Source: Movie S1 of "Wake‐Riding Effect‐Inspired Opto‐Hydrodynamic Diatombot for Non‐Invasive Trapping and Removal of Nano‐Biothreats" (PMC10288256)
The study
The authors use optical tweezers (1064 nm laser) on single cells of the diatom Phaeodactylum tricornutum, in a form with three elongated arms (average arm about 7.9 µm long, 1.8 µm wide). This diatom does not swim by itself. They test whether a laser-driven cell, which they call an opto-hydrodynamic diatombot (OHD), can act as a micro-robot in fluid.

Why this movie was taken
It is part of the basic description of the method, before any microbes or cultured cells are added. A laser trap is scanned along a ring (stated scanning radius 10 µm; the usual experimental settings are 50 mW and 8 kHz, not confirmed for this movie). Single panel, greyscale transmitted-light view, no fluorescent marker; the laser is not labelled. The printed heading reads "Optical control of OHD rotation". A blue mark is overlaid on the image; the paper does not explain it for this movie, but it is probably a position track. Scale bar 10 µm. No clock is printed, and frame interval and playback speed are not stated.

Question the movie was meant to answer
How does a single diatom behave, in position and orientation, under an annularly scanning optical trap?

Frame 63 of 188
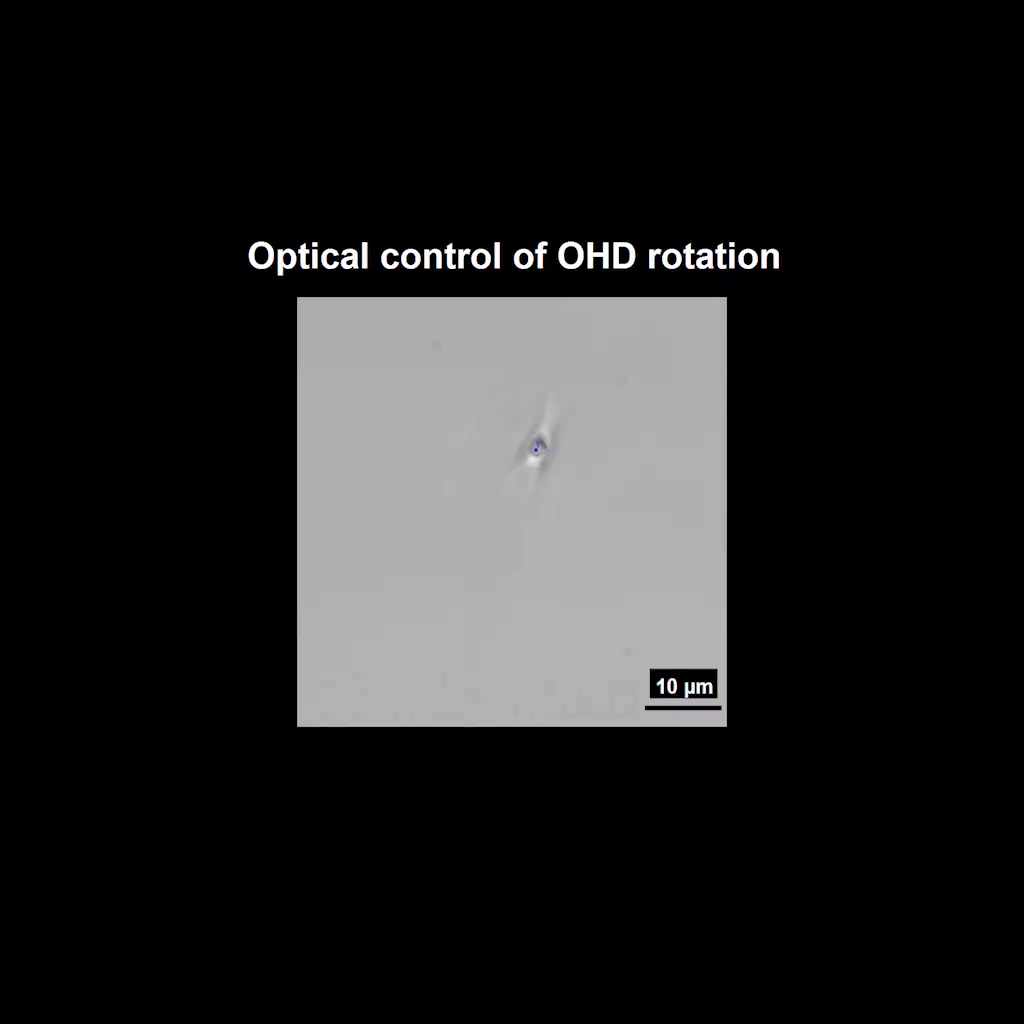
The system is a single triradiate cell of *Phaeodactylum tricornutum*, an alga in a stiff, mostly organic, weakly silicified wall. In other work the nucleus and the one chloroplast are central and vacuoles occupy the distal arms [PMC8072121]. This form has no flagella and does not glide, so it normally just drifts; sustained, directed movement here would have to come from outside forces. Because the cell refracts light more strongly than water, a focused laser can pull it toward high intensity. A trap swept fast around a ring should act on the cell as a time-averaged ring of light, and uneven forces on the three arms could turn it. At this size viscosity dominates, so the cell should stop almost as soon as the force does. The experiment asks whether this drive makes the cell orbit, spin about its own centre, or both.

In this first view the cell looks intact and lies alone in clear fluid, one long arm extended and two fainter arms splayed from the opposite end, probably partly out of focus. The overlaid mark, if it is a position track, is only a spot within the central body: tracking is just starting, so it says nothing yet about movement. One frame cannot show whether the cell is already trapped or rotating.

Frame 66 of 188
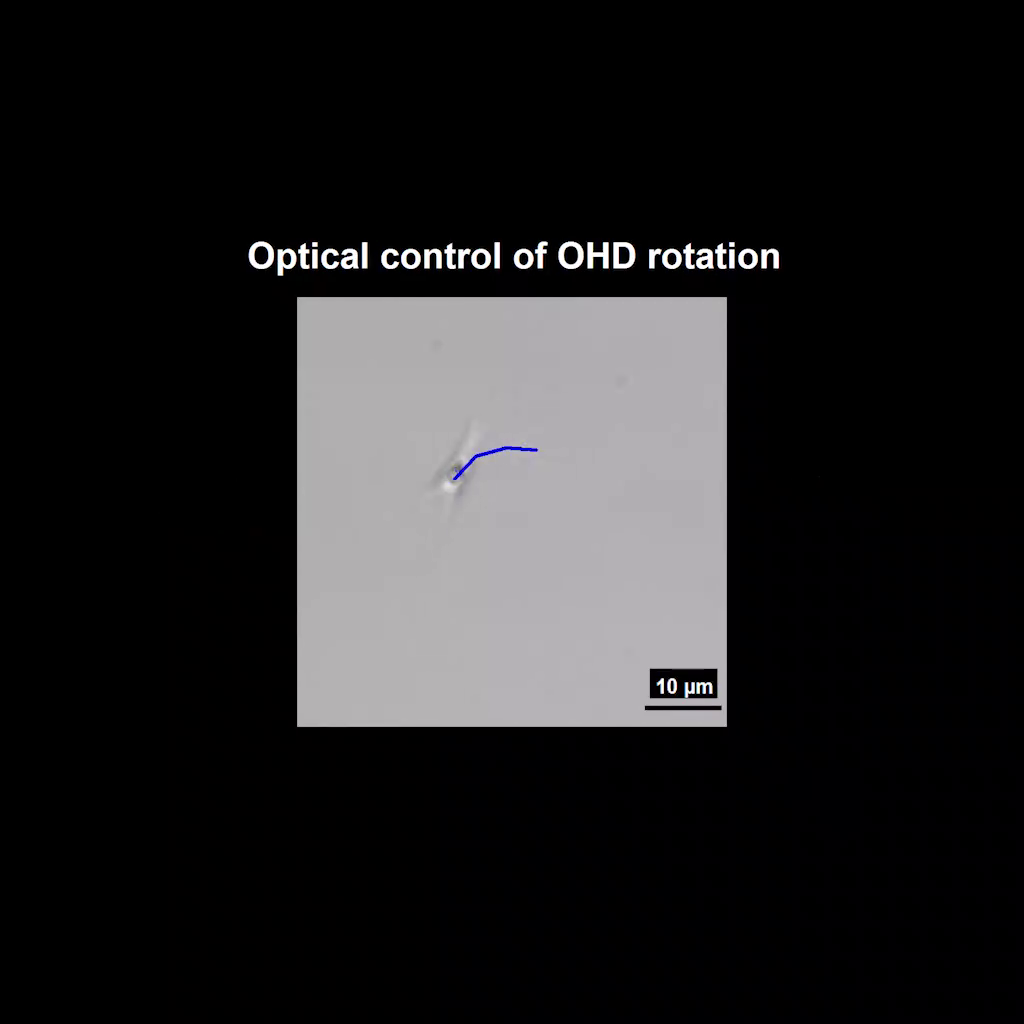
The cell is now being carried along a curved path, the orbital part of what the ring trap was expected to produce. Its central body covers about 12 µm in three nearly equal steps of roughly 4 µm, and the heading bends progressively to one side, giving a rough radius near the stated 10 µm, though this arc is too short to prove a closed orbit. Since the cell has no motor of its own, light is the likely driver: either each fast pass of the focus tugs it slightly along the ring, or the trap itself moves round slowly enough for the cell to follow. Viscous drag would prevent any coasting in both cases. A uniform current would not readily explain the bend.

Orientation behaves differently. The long arm tilts only about 5–10°, against the sense of the orbit, while the heading turns by about 50°, so the cell is mostly translating around the arc, not turning with it; spin is not yet evident.

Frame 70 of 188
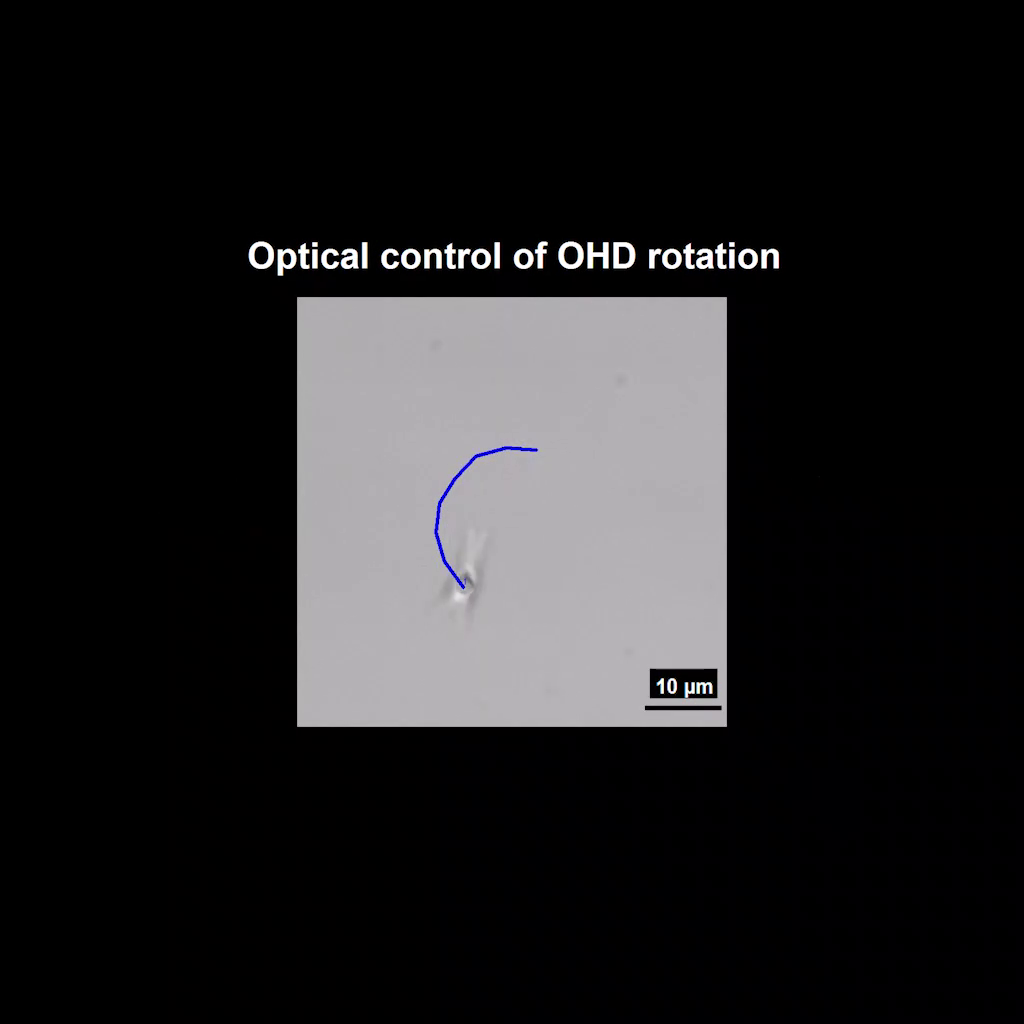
The ring trap has now carried the diatom through nearly half an orbit. The cell's track fits a circle of roughly 10 µm radius, matching the stated scanning radius, and the cell now heads partly back against its starting direction. This strengthens the case for optical guidance over drift or a uniform current. Its steps stay near 4 µm per frame, as expected if a fairly even push around the ring is balanced by viscous drag. Repeated tugs from a fast-scanned focus would do this, although a slowly circling trap could look similar.

The cell's orientation still lags its travel. The heading swings by nearly 80° over this interval, while the long arm and one of the opposite arms turn only about 10–15°, in the same sense as the orbit. That is probably a slow spin driven by weak net torque on the unequally placed arms, but a slight out-of-plane tilt could contribute. The arms show no clear bending, consistent with a stiff wall moving as one body.

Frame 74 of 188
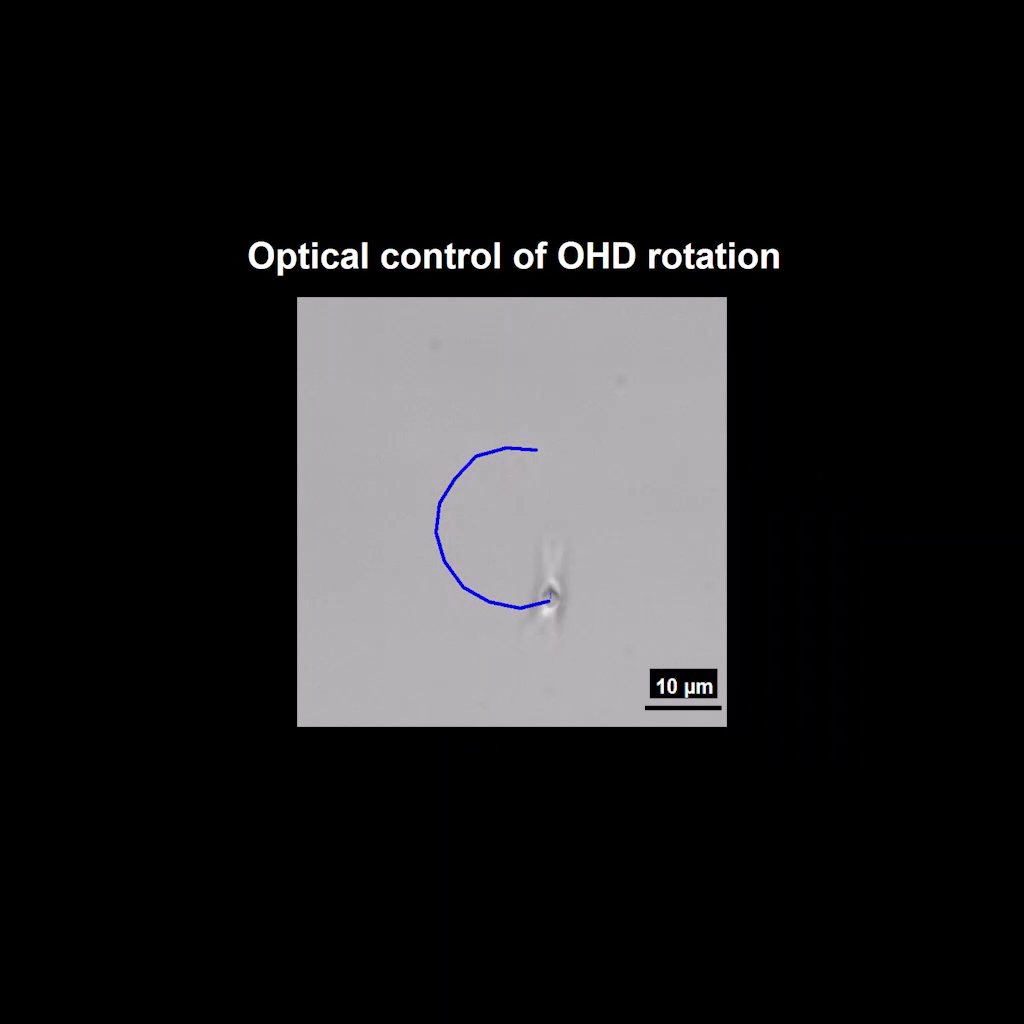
The ring trap has now taken the diatom about 220° around, past the point opposite its start, and it is beginning to curve back. The cell keeps to the same roughly 10 µm circle with steps near 4 µm, so the pull toward the ring and the push along it appear about equally strong on this side. The cell does not advance in the last frame, but that image looks repeated, so it is not good evidence of a pause.

The long arm turns only about 10° while the heading swings by almost 70°. The opposite arms shift in the same sense, which favours a slow in-plane spin over tilt alone. With so little spin, the long arm now points into the ring, whereas near the start it must have pointed outward. The light therefore probably grips mainly the thick central body, where organelles raise the refractive index, while the thin arms, largely off the ring, supply little torque.

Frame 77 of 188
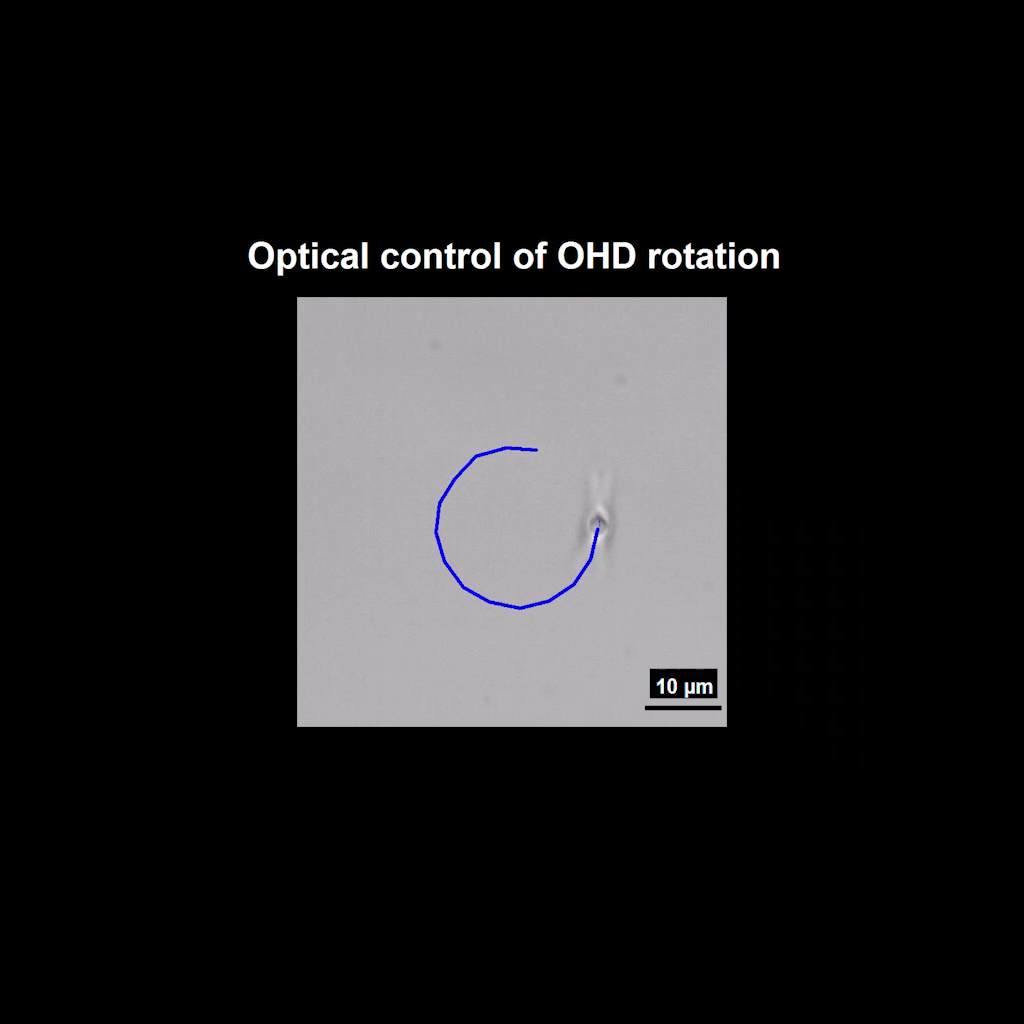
The diatom is still being carried around the light ring, and its orbit is now about three-quarters complete, roughly 285° from the start of the track. It again covers about 4 µm in each of the three steps and stays on a circle of about 10 µm radius. The apparent stop at the previous frame was therefore probably a repeated image, and the balance between optical push and viscous drag seems unchanged.

Spin has nearly ceased. The cell's heading swings by about 60°, yet its long arm turns by no more than a few degrees and now points almost along the direction of travel. The earlier slow spin is thus not steady, and orbiting does not force the cell to turn with it. Probably the light pulls mainly near the centre of drag, giving little net torque; an orientation favoured by the beam is another possibility. The opposite arms look fainter, so a slight tilt or focus change may hide a small rotation.

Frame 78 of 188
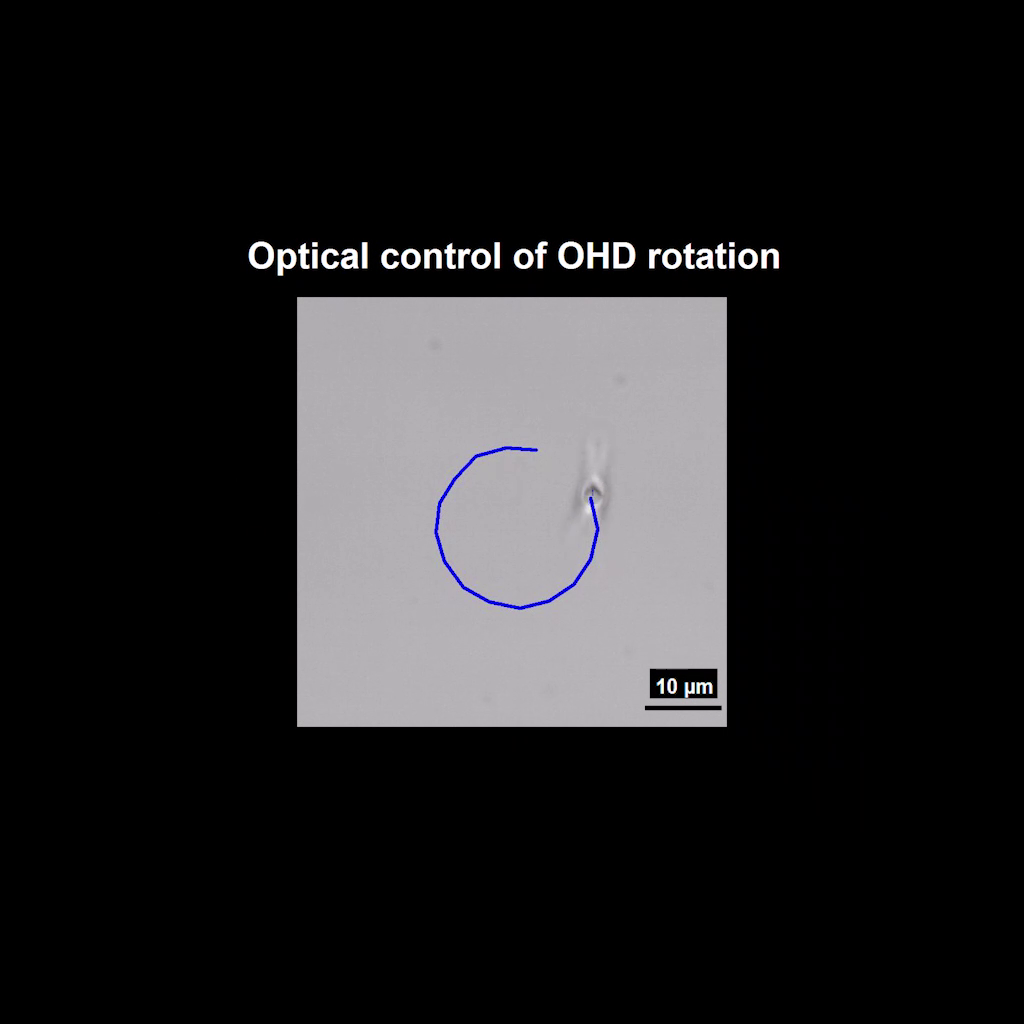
The ring trap carries the diatom one more step, to about 305–310° from the start of its track. It moves about 4 µm, stays on the same roughly 10 µm circle and now curves inward toward its starting point, leaving some 50° to close the loop. The steady step and radius show no change in the drive here.

The cell still does not spin with its orbit. Its heading swings by about 22°, while the long arm holds its direction to within a few degrees. With orientation nearly fixed, the arm no longer lies along the path but begins to lean outside it, reversing its inward lean on the far side.

One of the opposite arms looks clearer than before and its partner fainter, but the overlaid track has just moved off the first and onto the second, so this is no sign of a roll.

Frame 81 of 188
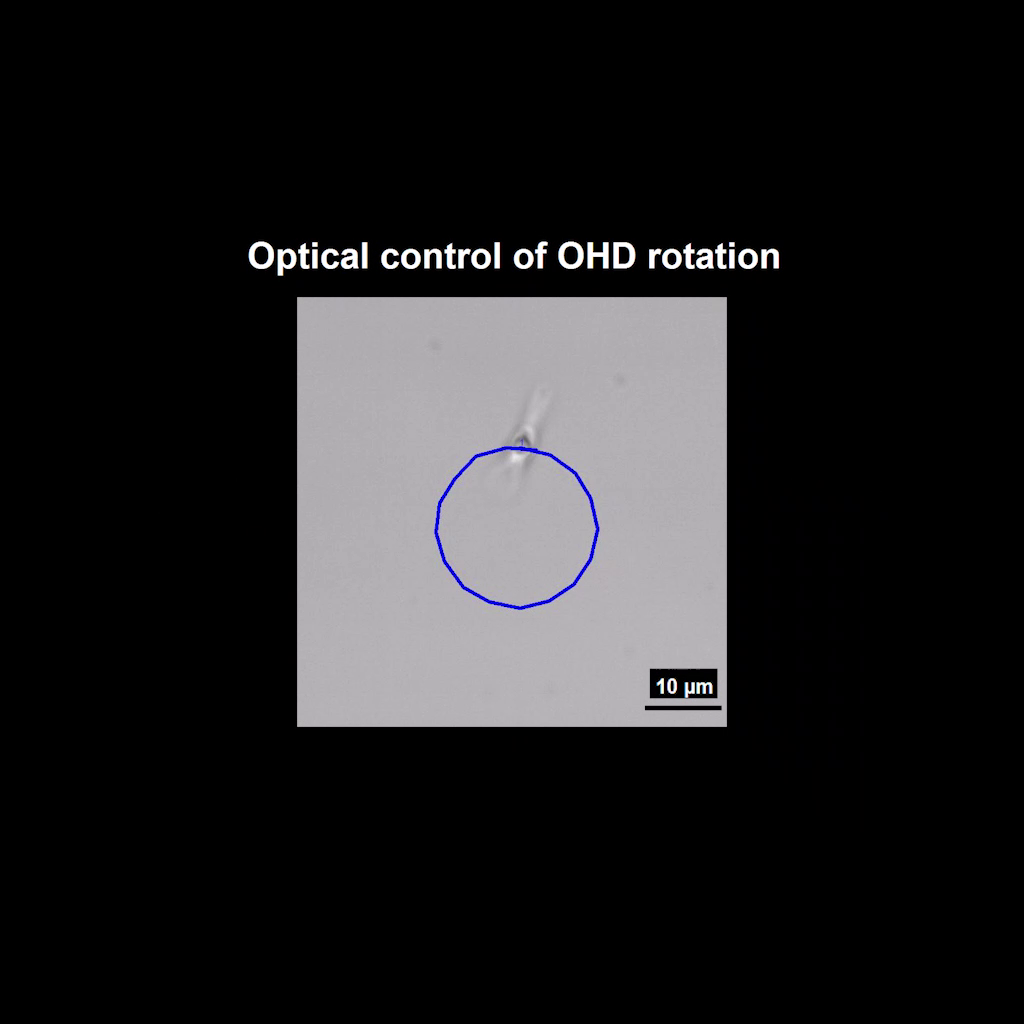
The ring trap has now carried the diatom through its first complete orbit. The cell's last three steps stay near 4 µm, and its track closes on the starting arc with little visible offset. Such repeatable guidance fits a stable light ring balanced by viscous drag, though one lap cannot establish long-term stability.

As the loop closes, the cell swings its long arm progressively by about 20° against the sense of the orbit, largely undoing the earlier turn. The "slow spin" in earlier notes therefore looks more like half of a rocking motion, with little net spin per lap. The arm's outer end trails the body here, as it did on the far side. Light probably pulls the body slightly ahead of the cell's centre of drag, so the torque reverses as travel direction changes. Uneven optical pull on the arms, or tilt out of plane, could also contribute.

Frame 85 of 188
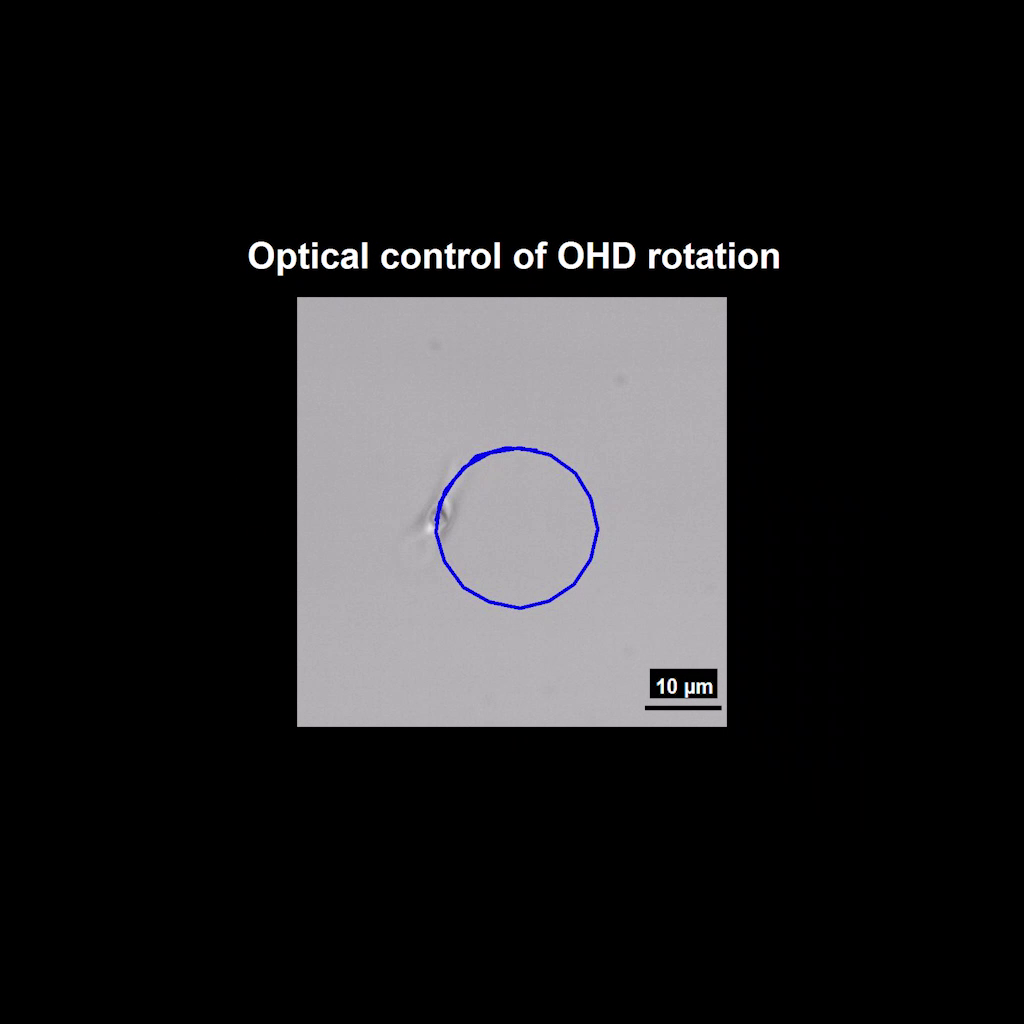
The diatom is now on its second lap, and the ring trap guides it over nearly the same path as before. The cell advances about 4 µm in each of four steps, almost 90° of arc, and its body stays within about a micrometre of its first-lap track. This repeatability gives no sign that the drive has shifted or that the cell is escaping from the ring.

The cell continues the backward swing at first: its long arm turns about 10° further against the orbit while its outer end still lags outside the ring. The swing then stops as the arm comes to trail close to the line of travel, where drag can no longer turn it much. That sequence suits drag torque on a cell gripped ahead of its centre of drag, though uneven optical torque on the arms could contribute.

The long arm looks fainter and shorter at the end, but it lies partly under the overlaid track, so tilt cannot be inferred.

